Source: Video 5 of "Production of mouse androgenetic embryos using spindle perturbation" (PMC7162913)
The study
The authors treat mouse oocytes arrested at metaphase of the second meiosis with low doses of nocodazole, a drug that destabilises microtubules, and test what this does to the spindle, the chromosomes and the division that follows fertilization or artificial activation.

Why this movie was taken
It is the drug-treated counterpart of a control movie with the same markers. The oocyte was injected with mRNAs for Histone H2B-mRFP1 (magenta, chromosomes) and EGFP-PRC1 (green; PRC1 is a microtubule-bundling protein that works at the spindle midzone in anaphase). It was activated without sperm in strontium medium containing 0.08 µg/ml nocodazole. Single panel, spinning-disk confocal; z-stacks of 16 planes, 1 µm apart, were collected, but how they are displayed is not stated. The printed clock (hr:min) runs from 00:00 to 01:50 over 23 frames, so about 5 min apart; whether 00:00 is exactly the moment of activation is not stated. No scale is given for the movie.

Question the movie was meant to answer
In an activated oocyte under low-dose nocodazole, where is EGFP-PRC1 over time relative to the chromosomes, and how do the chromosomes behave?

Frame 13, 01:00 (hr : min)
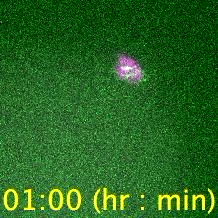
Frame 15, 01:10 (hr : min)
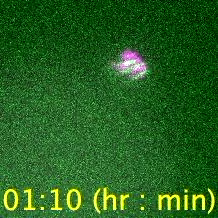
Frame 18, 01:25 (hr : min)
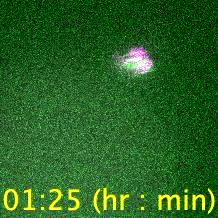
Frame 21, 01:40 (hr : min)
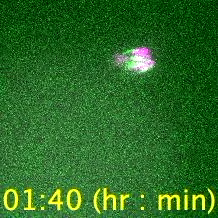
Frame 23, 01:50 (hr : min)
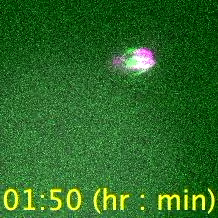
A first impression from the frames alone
Late PRC1 streaks appear outside the chromosomes, first on one flank and then on the other. Seen: a chromosome-poor EGFP-PRC1 streak starts beside the outer lobe at about 01:30, is distinct by 01:40 and brightens at 01:45. A thinner one on the opposite flank is distinct by 01:50. Together they bracket the mass between the large cap and the small cluster, although total PRC1 enrichment has levelled off. Known: PRC1-bound midzone microtubules help to place the cytokinetic signal through Aurora B and centralspindlin partners. Inference: these could be peripheral bundles approaching the cortex at a future furrow or protrusion neck, so furrow signalling may be possible without orderly segregation. They could instead be bundles uncovered by rotation.

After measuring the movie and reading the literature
Division-protein streaks beside unseparated egg chromosomes
In the one drug-treated mouse egg filmed, bands of the microtubule-bundling protein PRC1 lie on both sides of the unseparated chromosomes, most likely as the outer members of a striped array that the authors already describe and draw, and not as a late two-step event.

First the limits: there is one treated PRC1 oocyte, with no tubulin label, no membrane marker and no z-stack. Whether the streaks are microtubule overlaps, whether they touch the cortex, and whether anything rotated in depth cannot be tested here.

When a mouse egg is activated under low-dose nocodazole, its chromosomes fail to separate and are pushed together into the second polar body. The first reader saw PRC1 streaks appear late outside the chromosomes, outer flank first and inner flank second, and asked whether they mark a coming furrow.

The streaks are real. The outer one exceeds the cytoplasm limit in 5 of 5 frames 19-23, at 8-11.5 noise units against 4, and a separate arc is in the printed PRC1 panel at 100 minutes. The sequence is not supported: the lower bundle is present in 9 of 9 frames from 01:10, and the outer one in 8 of 8 from 01:15. Its outermost rim passes in 8 of 9. What comes late is the loss of magenta. The outer streak hardly moves while both edges of the neighbouring chromosome lobe shift about 7 pixels and red at the streak falls from 181 to 37.

The best explanation, inferred, is that these are the outer stripes of one array on the small spindle. Four ridges are already separate in frame 15. Fixed treated oocytes have microtubule bundles around the chromosomes. The control oocyte has one compact midzone in 14 of 14 frames. Against a simple uncovering, the streak also brightens, total PRC1 rises 15%, the late stripes fan by up to 37 degrees instead of lying parallel, and a dip test for the lower streak passes only in frame 15. New loading probably contributes.

The future-furrow idea fits poorly. A shouldered protrusion is visible by frames 17-19 and the authors outline a polar body at frame 21, before or as the streaks become clear of chromosomes. In one other treated oocyte anillin is at the protrusion base by 40 minutes; the paper places the ring at the neck, not the spindle equator. A role for the earlier, dimmer stripes is not excluded.

The source paper already reports PRC1 in a 'stripe-like pattern' near the chromosomes, kept after polar body formation, and its model draws bars on both flanks. Extrusion without segregation is also known in worm oocytes (PMC7571700). Only the order of stripes and the lobe shift are unreported, from one oocyte. I score it low.

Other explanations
1. Peripheral bundles approach the cortex and mark a future furrow (first reader), about 6%. Untested directly: no membrane or ring marker in this oocyte. FOR: peripheral microtubules precede anillin at the cortex in fly male meiosis (PMC4029619, abstract only). AGAINST: a protrusion with a shoulder is visible by frames 17-19 (by eye on a smoothed contour) and the authors outline a polar body at 100 min = frame 21, so for frames 21-23 the furrow is not future. But flank ridges exist from frames 15-16, about when the protrusion forms, so an earlier role is not excluded. In Video 6 (1 other oocyte) the anillin band is present at 00:40, at the neck and not at the spindle equator. The upper streak is on the side away from the neck; the lower is nearer it.
2. New bundles form separately on each flank, about 9%. FOR: upper streak brightens, total PRC1 +15%, stripes fan. AGAINST: both flanks carry ridges from frames 15-16, lower first.
3. Colour-codec or saturation artefact, about 2%. AGAINST: green-channel ridges in 8 of 8 and 9 of 9 frames; upper arc in printed Fig. 3g.
4. PRC1 at the polar-body membrane, about 3%. FOR: the upper streak lies near the outer edge. AGAINST: it is a short straight streak, not a rim around the protrusion. Not excluded without a membrane marker.

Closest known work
PMC7162913 (source, opened): nearest; the same oocyte. It reports stripe-like PRC1 near unsegregated chromosomes and draws flank bars. Left as new: only the timing of individual stripes and the shift of one chromosome lobe, in one oocyte.
PMC7571700 (opened, passages): worm oocytes; spindle bipolarity and chromosome segregation not required for ring formation and polar body extrusion. Same principle; different species and perturbation; no PRC1 flank streaks in the passages read.
PMC3179692 (opened, passages): mouse eggs; cap protrusion persists in nocodazole, anaphase midzone induces furrows at its shoulder. No PRC1 imaging in the passages read; the Methods give 10 uM nocodazole.
Abstracts only: PMC4029619 (peripheral microtubules before anillin, fly meiosis), PMC3672163 (MKlp2 and Aurora B at the equatorial cortex, drug-induced monopolar cytokinesis), PMC9701229 (chromosomes separate PRC1 bundles sterically in mitosis).

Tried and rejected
Rejected: (a) late onset, first outer then inner, because the lower bundle is above null in 9 of 9 frames 15-23 and the upper in 8 of 8 frames 16-23; (b) levelled PRC1, because the total rises about 15% after frame 18; (c) pure codec artefact; (d) my own first wording that the chromosomes compact: both edges of the upper lobe shift equally, so it slides in projection; (e) my own first wording that the stripes are parallel: late in the movie they fan by up to about 37 degrees.
Weak or failed: the dip measure for the lower flank passes only in frame 15; the rim measure fails in frame 21; red values carry some PRC1 brightness through colour subsampling; the null boxes are flat cytoplasm and do not model the edge of a bright mass. Could not be run: cortex contact, 3D rotation, tubulin overlap, a second treated oocyte.

